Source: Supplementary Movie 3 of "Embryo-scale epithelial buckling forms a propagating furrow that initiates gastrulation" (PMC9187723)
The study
The authors combine whole-embryo light-sheet imaging, laser manipulation and a 3D computational model of the embryo surface to study the mechanics of ventral furrow formation at the start of gastrulation in Drosophila.

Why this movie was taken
It gives measurements of ventral cell surfaces in a living embryo, to compare with the model. It is a 3D rendering of multi-view light-sheet (MuVi SPIM) data, with the ventral side in view. Grey is the cell membrane signal, most likely from Gap43::mCherry in a klar background, the stock the methods list for 3D segmentation of mesoderm cells; the movie's own description does not state the genotype. Colours are not fluorescence: they mark computer-segmented apical surfaces of ventral cells, apparently grouped in stripes parallel to the anterior-posterior (AP) axis at different distances from the ventral midline. The AP axis appears to run horizontally; which end is anterior is not stated. Single panel. A clock is printed at lower left in later frames (probably min:s), but not in the first frame. Scale bar 50 µm.

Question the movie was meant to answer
How do the apical surfaces of ventral cells change in size, shape and position over time, and does this depend on distance from the midline?

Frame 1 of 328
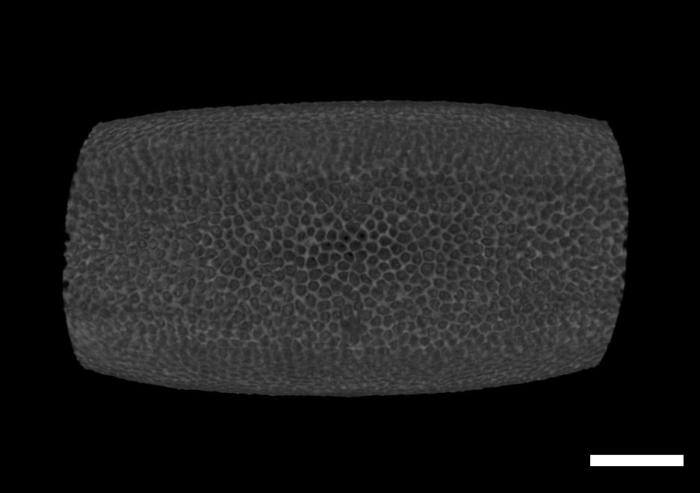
The ventral epithelium of this Drosophila embryo is still a single, unfolded sheet at about the onset of gastrulation. Its cells form when membrane grows inward between the nuclei of the syncytial blastoderm, giving tall columns whose apical faces point outward. From other work, Dorsal activates Twist and Snail in a ventral band, the future mesoderm. Fog and T48 signalling there recruits Rho1 and myosin II to the apical cortex, and adherens junctions link these contractile networks from cell to cell. The mid-ventral cells then constrict and the sheet folds inward as the ventral furrow, while more lateral mesoderm cells are stretched toward the midline. The experiment will follow apical surfaces in rows at different distances from the midline, to ask how each cell's own contraction and the pull of its neighbours combine over a curved, closed embryo.

For now the membrane marker outlines a fairly even mosaic of polygons roughly 5–7 µm across, with no groove, no band of small apices and no consistent stretching toward a midline. Tissue-scale tension therefore has not visibly reshaped the cells, although myosin, unlabelled here, could already be accumulating. The darker central patch probably reflects rendering depth rather than constriction, and crowding at the flanks is mostly the embryo's curvature seen obliquely.

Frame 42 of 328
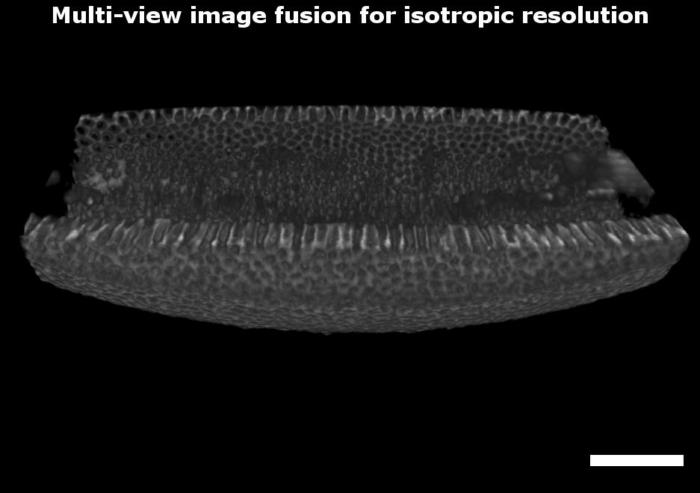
The epithelium shows no visible morphogenesis here: the rendering is being turned and digitally opened, so the gap is not a wound or a furrow. The view instead shows how the tissue is built. The embryo wall is one layer of narrow columnar cells around an interior with little membrane signal, presumably mostly yolk. Along the cut edge, Gap43 most likely marks the lateral membranes as closely spaced upright walls, while the outer surface remains a mosaic of polygons with no evident band of constricted cells.

This architecture matters for furrowing. If a cell roughly conserves its volume, as other work on these cells indicates, shrinking its apex must lengthen the cell or widen its base. Apical junctions would also pass that pull to neighbours around the curved shell. The cut face is oblique and possibly cropped, so its apparent height is not true cell height. The dark patch seen earlier fades as the view turns, supporting a rendering effect rather than constriction.

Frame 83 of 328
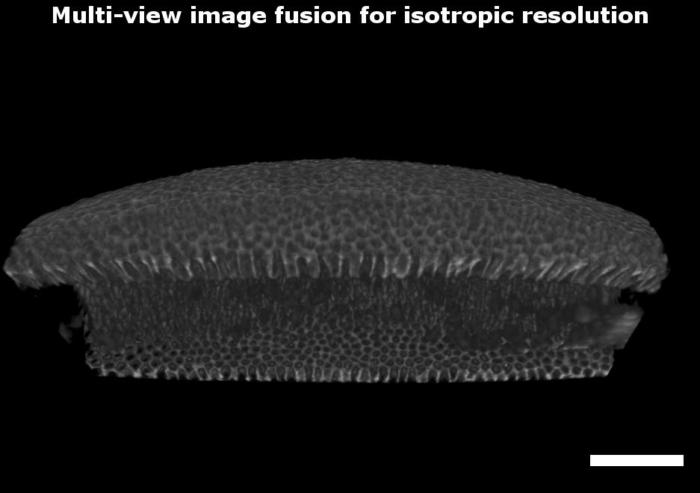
The epithelium itself did not visibly change; the same cut shell is being turned, and individual bright lateral membranes keep their places and neighbours throughout. Seen nearly face-on partway through, both cut edges show cells roughly 25–30 µm tall and only several µm wide, with membranes running through most of that depth. This fits a sheet at or near the end of cellularization, and the similar height along both edges shows no local shortening or wedging where it is cut.

From inside, we look toward the basal ends, where the lateral membranes form a honeycomb. Its clearest zone shifts across the tissue as the view turns, so it reflects sightlines running down the cell axes, not a specialized band of cells. Long lateral walls probably matter mechanically, because they tie apical shape change to the whole depth of each cell, but no furrowing is visible yet.

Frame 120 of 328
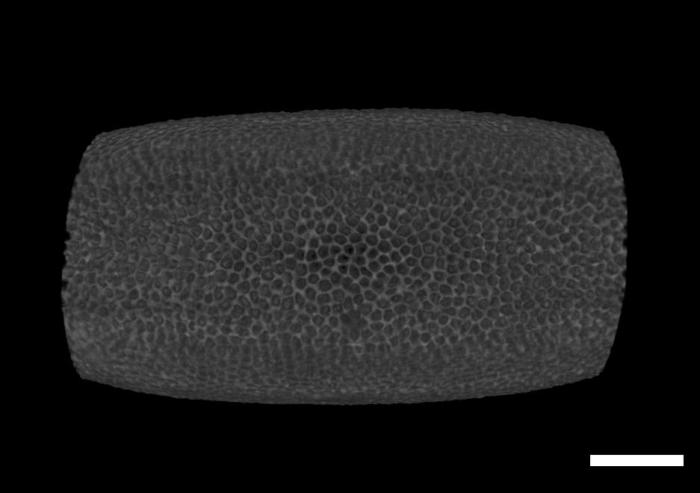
The ventral epithelium is not visibly reshaping. The rendering turns back and the digital cut leaves view, so the outer surface again appears as an unbroken sheet. Facing the viewer, Gap43 probably outlines cells about 5–7 µm across, with no groove or AP-aligned band of small or stretched cells. Mesodermal fate is probably already patterned here, but apical size does not yet reveal it.

The dark patch and sharpest polygons move onto different cells as the view turns. This supports a sightline effect: looking down a column's axis reveals its membrane-poor interior, while oblique views overlap many lateral walls.

The shell curves more strongly around its circumference than along the AP axis, about 300 µm of which is shown between cropped ends. In other work on furrowing, this elongated geometry helps build higher AP tension, so cells narrow mainly across the midline (PMC5440693). The nearly isotropic cells here are the baseline for testing that.

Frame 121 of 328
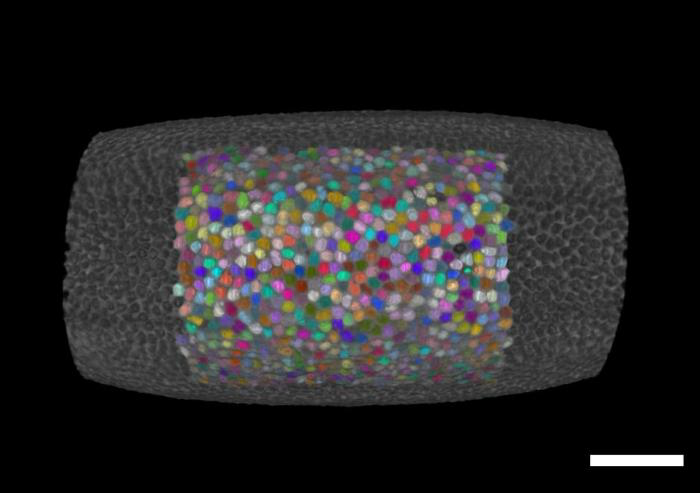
The ventral epithelium does not visibly change shape here; what appears is computer segmentation that gives individual cells their own identity. The marked patch covers about 180 µm along AP and roughly 130 µm across in projection, perhaps 20 or more cells wide. That is probably enough to include most of the prospective mesoderm's width, although no fate marker confirms its borders.

Cells facing the viewer have similar, rounded-polygonal apices about 6–7 µm across, with no AP-aligned strip of small or stretched ones. Those toward the flanks look flattened because the shell curves away, so true areas must be measured on the curved surface. The labels are mixed cell by cell, not yet grouped by distance from the midline.

Single-cell identity matters because, in other work, neighbouring mesoderm cells constrict unevenly, in myosin-driven pulses. Following each apex can separate that variation from a consistent dependence on position. This remains the baseline, with no visible sign of furrowing.

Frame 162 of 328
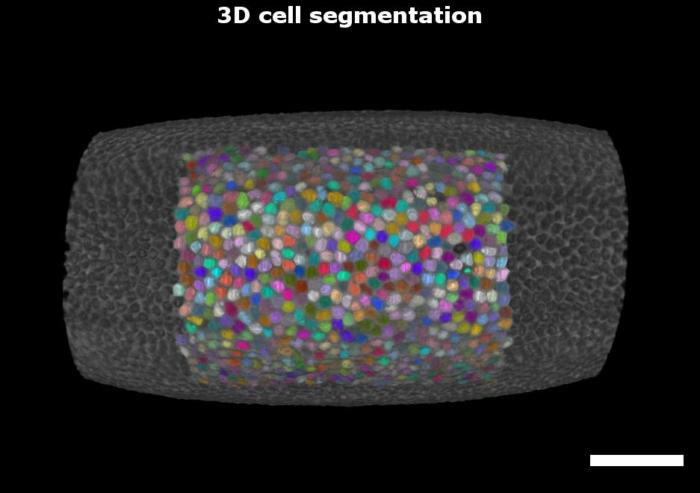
The ventral cells do not change over this interval: every labelled cell keeps the same outline and neighbours, with no flicker in apical size. In other work, contraction pulses before constriction recur about every 85 s (PMC4445457), so such perfect stillness most likely means one time point is being held. It says nothing about whether the tissue is mechanically quiet or myosin has begun to accumulate.

The caption now names this a 3D cell segmentation, while the authors' description of the movie calls the labels segmented apical surfaces. The two fit together if apices are extracted from reconstructed cells, but only the outer ends are visible here, so the view cannot show whether each label continues down the column. That matters because the apex is only one face of a roughly volume-conserving column. A 3D outline lets apical area be measured on the curved shell and, in principle, related to cell lengthening or basal widening. No furrowing or AP-aligned difference in cell size is visible yet.

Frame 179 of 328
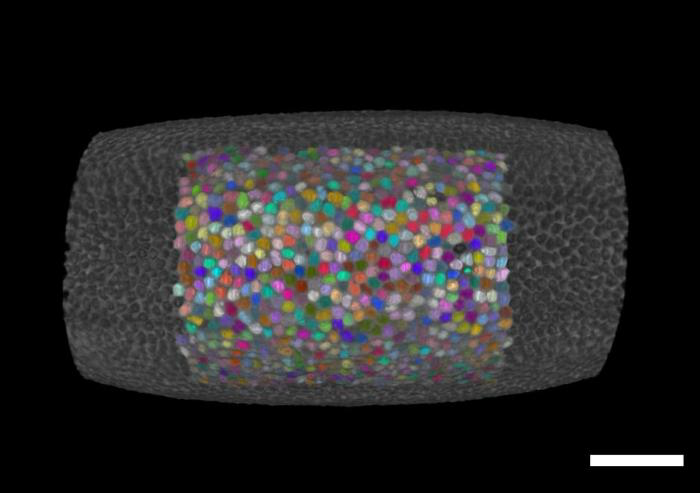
The ventral cells do not visibly change: each labelled cell keeps its outline, its neighbours and its place in the sheet, and the unlabelled epithelium around the patch is equally still. This again fits a single held time point, so it cannot tell us whether the mesoderm is quiet, pulsing or already building apical myosin. The mosaic still shows no AP-aligned strip of small apices, no cells stretched toward a midline and no groove, so it remains the pre-furrow reference against which later changes in apical area and shape can be judged.

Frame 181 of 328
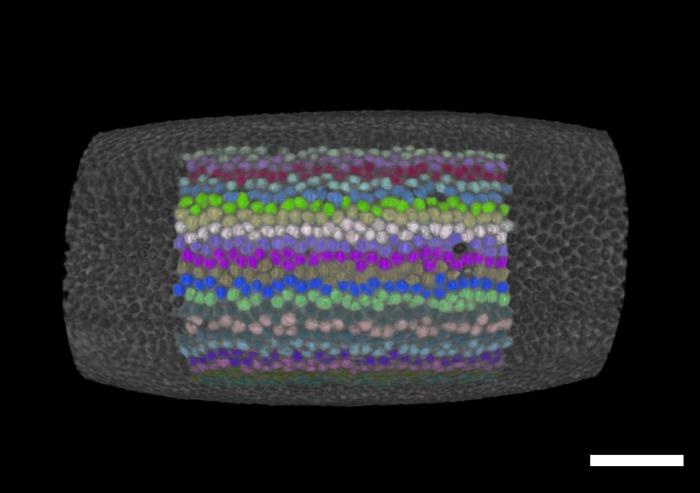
The ventral cells themselves do not visibly change: outlines and neighbours persist while each cell's individual label gives way to a shared one. About 20 AP-parallel strips, each roughly 7 µm wide near the middle and one to two staggered cells deep, now step outward around the circumference. The strips are not anatomical files or boundaries of fate. Their zigzag edges follow the staggered, roughly hexagonal packing of the epithelium, and no size difference yet sets one strip apart.

The grouping makes biological sense because, in other work, apical myosin falls from the ventral midline toward the flanking mesoderm (PMC11321041). Cells in a strip should therefore share similar contractility and pull from more lateral or medial neighbours. Averaging along a strip would smooth out pulsatile cell-to-cell differences and expose that graded behaviour. Mesoderm is about 18 cells wide in other studies (PMC9081377), so these strips probably span all of it and some neighbouring ectoderm, although the midline is unmarked.

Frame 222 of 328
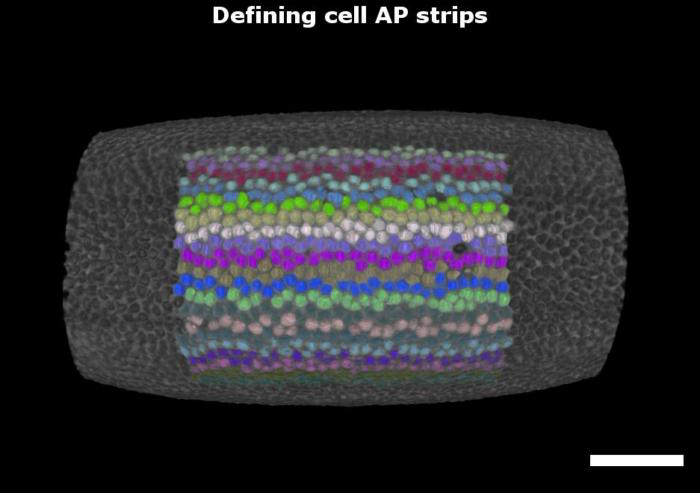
The ventral cells did not visibly change. Each keeps its outline, neighbours and strip membership throughout, consistent with a single held time point, so nothing can be inferred about pulsing or myosin build-up.

The caption now confirms that cells are being grouped into AP strips, which serve as position bins around the circumference. Because a strip is one to two staggered cells deep, a cell and its neighbour across a strip edge may behave almost alike, and any sharp difference between strips later would need to exceed this mixing. The few unlabelled cells inside the patch stay the same size and have intact neighbours, so they are probably segmentation omissions rather than cells constricting early or leaving the sheet. No strip yet has smaller or stretched apices, and there is no groove.

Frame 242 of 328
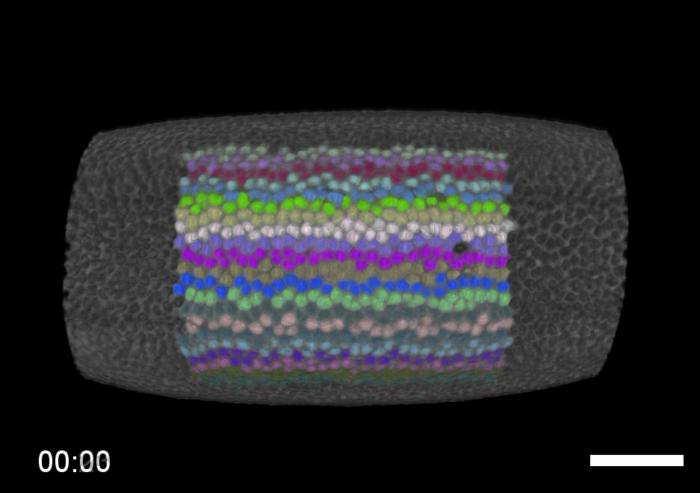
The ventral cells are still at their pre-furrow baseline: through almost the whole interval every labelled cell keeps its outline, neighbours and strip, and no strip has smaller or AP-stretched apices. The clock now appears, reading 00:00 with a second, fainter time beneath it, so the stillness of the earlier views was most likely one held time point and the living sequence is only now starting. The membrane outlines beyond the labelled patch soften at the same moment, which is probably two time points being blended rather than Gap43 leaving the membrane or cells losing their borders.

Time zero is therefore a reference for the measurements, not evidence that contraction begins here; apical myosin, unlabelled, could already be assembling. From now on, changes in strip width can report real mechanics: strips whose cells constrict should narrow around the circumference, while strips pulled by them should widen or shift toward the midline.

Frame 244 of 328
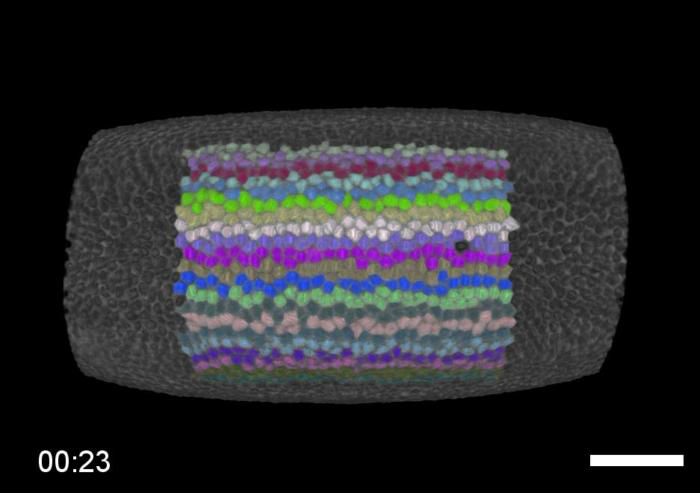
The ventral cells keep their neighbours and strip positions over the first 23 s of the living sequence, assuming the clock is min:s, and they show no directed constriction. Every strip runs straight along AP at much the same width, and none has small or stretched apices. The one persistent unlabelled cell stays in place without shrinking, which again suggests a segmentation gap rather than an early constricting cell.

The labelled outlines do become more angular and fit together more tightly. In other work, domed mesodermal apices flatten just before constricting, but here the change reaches the most lateral strips too and coincides with the end of a blend from the held view, so it is more likely a rendering or segmentation difference.

The lack of shrinkage does not mean the cells are inactive. Apical constriction takes minutes in other studies, so myosin could be pulsing or accumulating now without a net area change.

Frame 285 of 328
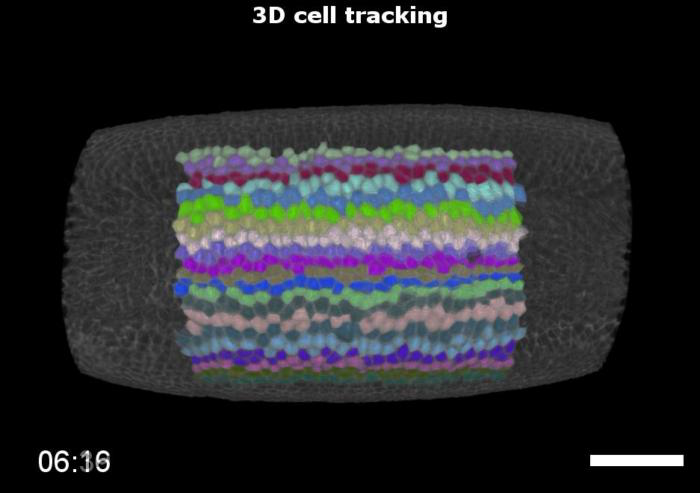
The mid-ventral cells have begun collective apical constriction, and flanking cells are being drawn toward them. Four or five central strips narrow across the circumference, the innermost by roughly a third, while their AP length barely changes, so these apices become shorter across than along AP. This locates the probable midline among them. Strips several rows out on both sides widen and shift inward by a few µm, whereas the outermost hardly move. Strip order persists, arguing for shape change rather than neighbour exchange. The unlabelled cell shifts inward with its neighbours and remains in the sheet.

Change is slight until about 4 min, then clearest from 05:29 to 06:16. In other work, pulsed myosin contractions give way to ratcheted, tissue-wide constriction at this stage. Shortening mainly across the midline probably reflects resistance to AP shortening along the elongated embryo. Flanking cells may contract too, but weakly enough to yield to the central pull. No groove is visible yet.

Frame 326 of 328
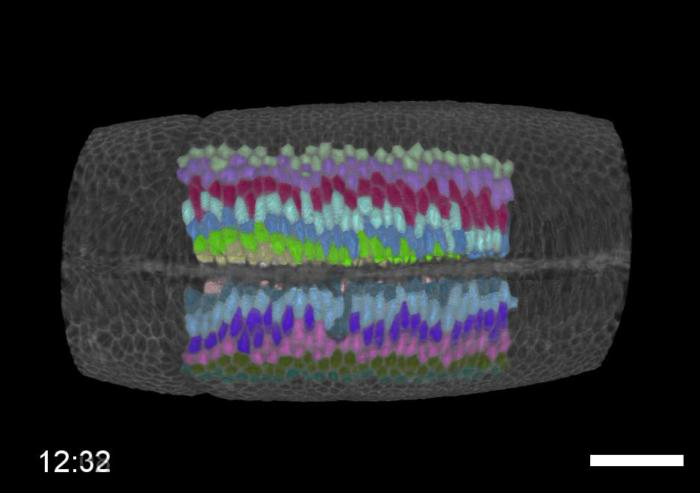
The mesoderm now folds inside the embryo. Between 07:26 and 08:37 the mid-ventral apices collapse into slivers along AP. By 10:34 most of these rows have left the surface, first away from the end bearing the new notches, and by 12:32 the furrow's lips have drawn in to a seam about 10 µm wide. About seven strips have gone in near the notches and about ten at the opposite end; their cells are hidden in the fold, not lost.

Flanking cells do the opposite: they slide toward the midline and lengthen across it, with some strips at least doubling in width even allowing for the curved surface, and keep stretching as the furrow closes. The outer edges of the labelled patch move only 2–3 µm. In other embryos the lateral ectoderm likewise stays put at first, while peripheral mesoderm stretches, and moves only once rapid internalization starts (PMC4846315). This graded response suggests that strongly contractile central cells pull weaker neighbours through their junctions. Inward bending probably combines apical tension, wedging of volume-conserving cells and AP tension along the curved band, but cell depth is not visible here.

The paired notches, faint by about 07:26 and roughly twice as deep by 12:32, are probably the cephalic furrow, marking the nearer end as anterior.

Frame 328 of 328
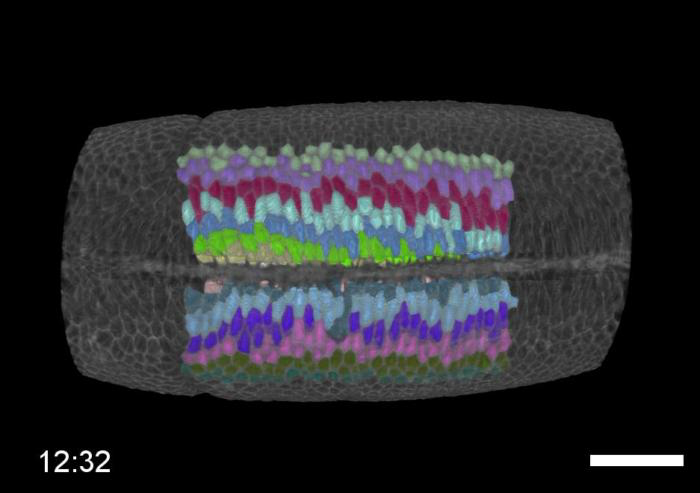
The mesoderm did not visibly change: the clock stays at 12:32 and every cell keeps its outline and neighbours, so this last time point is most likely being held. It does not show that invagination has stopped, and the movie ends before the internalized cells can be seen spreading.

The final state still answers part of the question. Apical behaviour is graded with distance from the midline: central rows are inside, rows beside the seam are drawn out across it, and the outermost cells remain nearly isotropic. Internalization is also uneven along AP. On one flank, the two strips nearest the lip by the probable cephalic furrow have almost disappeared at the other end, where the next strip out meets the seam. The opposite flank keeps no extra strip there to compensate; its lip strip, still a whole patch near the notch, survives elsewhere only as fragments. Slightly oblique strips alone would therefore not explain the difference, and more tissue was probably drawn in at that end. Surface views alone cannot separate active contraction from passive stretch.

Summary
The ventral epithelium folds because its central cells shrink their apical faces while junctions carry the pull to weaker neighbours. In other work, Twist and Snail drive this through Fog, T48, Rho1 and apical myosin, none of which is labelled here. The opening views, probably one held time point, show a sheet of columnar cells roughly 25–30 µm tall, with even apices of about 6 µm and no furrow. The living sequence starts at 00:00 and changes little until about 4 min. The central rows then narrow across the midline at an increasing pace, by about a third at 06:16, while keeping their AP length. From 07:26 to 08:37 these apices collapse into slivers. Paired notches, probably the cephalic furrow, are faint by about 07:26 and deepen to the end. Most central rows have left the surface by 10:34, and by 12:32 the furrow lips are about 10 µm apart, with about seven strips inside near the notches and ten at the other end. Flanking cells slide inward and lengthen across the midline, while the outermost barely move.

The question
Apical behaviour clearly depends on distance from the midline. Frames 181 and 244 show similar cells in every strip. By frame 285 central apices have narrowed, and strips several rows out have widened and shifted inward. Frames 326 and 328 show the central rows internalized, flanking cells elongated across the midline, some at least doubled, and the outermost nearly isotropic. Strip order persists, so shape change and folding account for most of the movement. In other work the switch from constricting to expanding apices falls between the fourth and fifth cell rows from the midline (PMC11321041), which fits the four or five strips that narrow here.

The movie answers the question clearly for shape and position, but only partly for size: no areas are plotted, curvature foreshortens lateral cells, and internalized apices are hidden. It cannot separate active contraction from passive stretch.

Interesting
First, more strips have disappeared at the presumed posterior end in frame 328: about two on one flank and most of one on the other. Mesoderm intake may vary along AP, or the anterior part may simply fold later; in another wild-type embryo of this study the furrow also reaches the anterior last. Moderately sure of the pattern, unsure of its cause. Test: align strips to Snail, follow the fold to completion and compare many embryos.

Second, neighbours within a flanking strip stretch unequally, exaggerating edges that were already staggered; one patch beside the seam reaches far outward among more lateral cells. Local differences in myosin or adhesion could make some cells yield more. Fairly sure of the unevenness, but the patch is probably a segmentation error, since its outward bulge appears before strong stretching and shows no clear cell borders inside. Test: check it against raw membranes, then track myosin and E-cadherin per cell.

Third, the labelled patch keeps its AP length to within about 5% through folding. The tissue may resist AP shortening, with germband extension not yet contributing. Fairly sure of the length, less of the mechanics. Test: laser cuts across and along AP, measuring recoil.

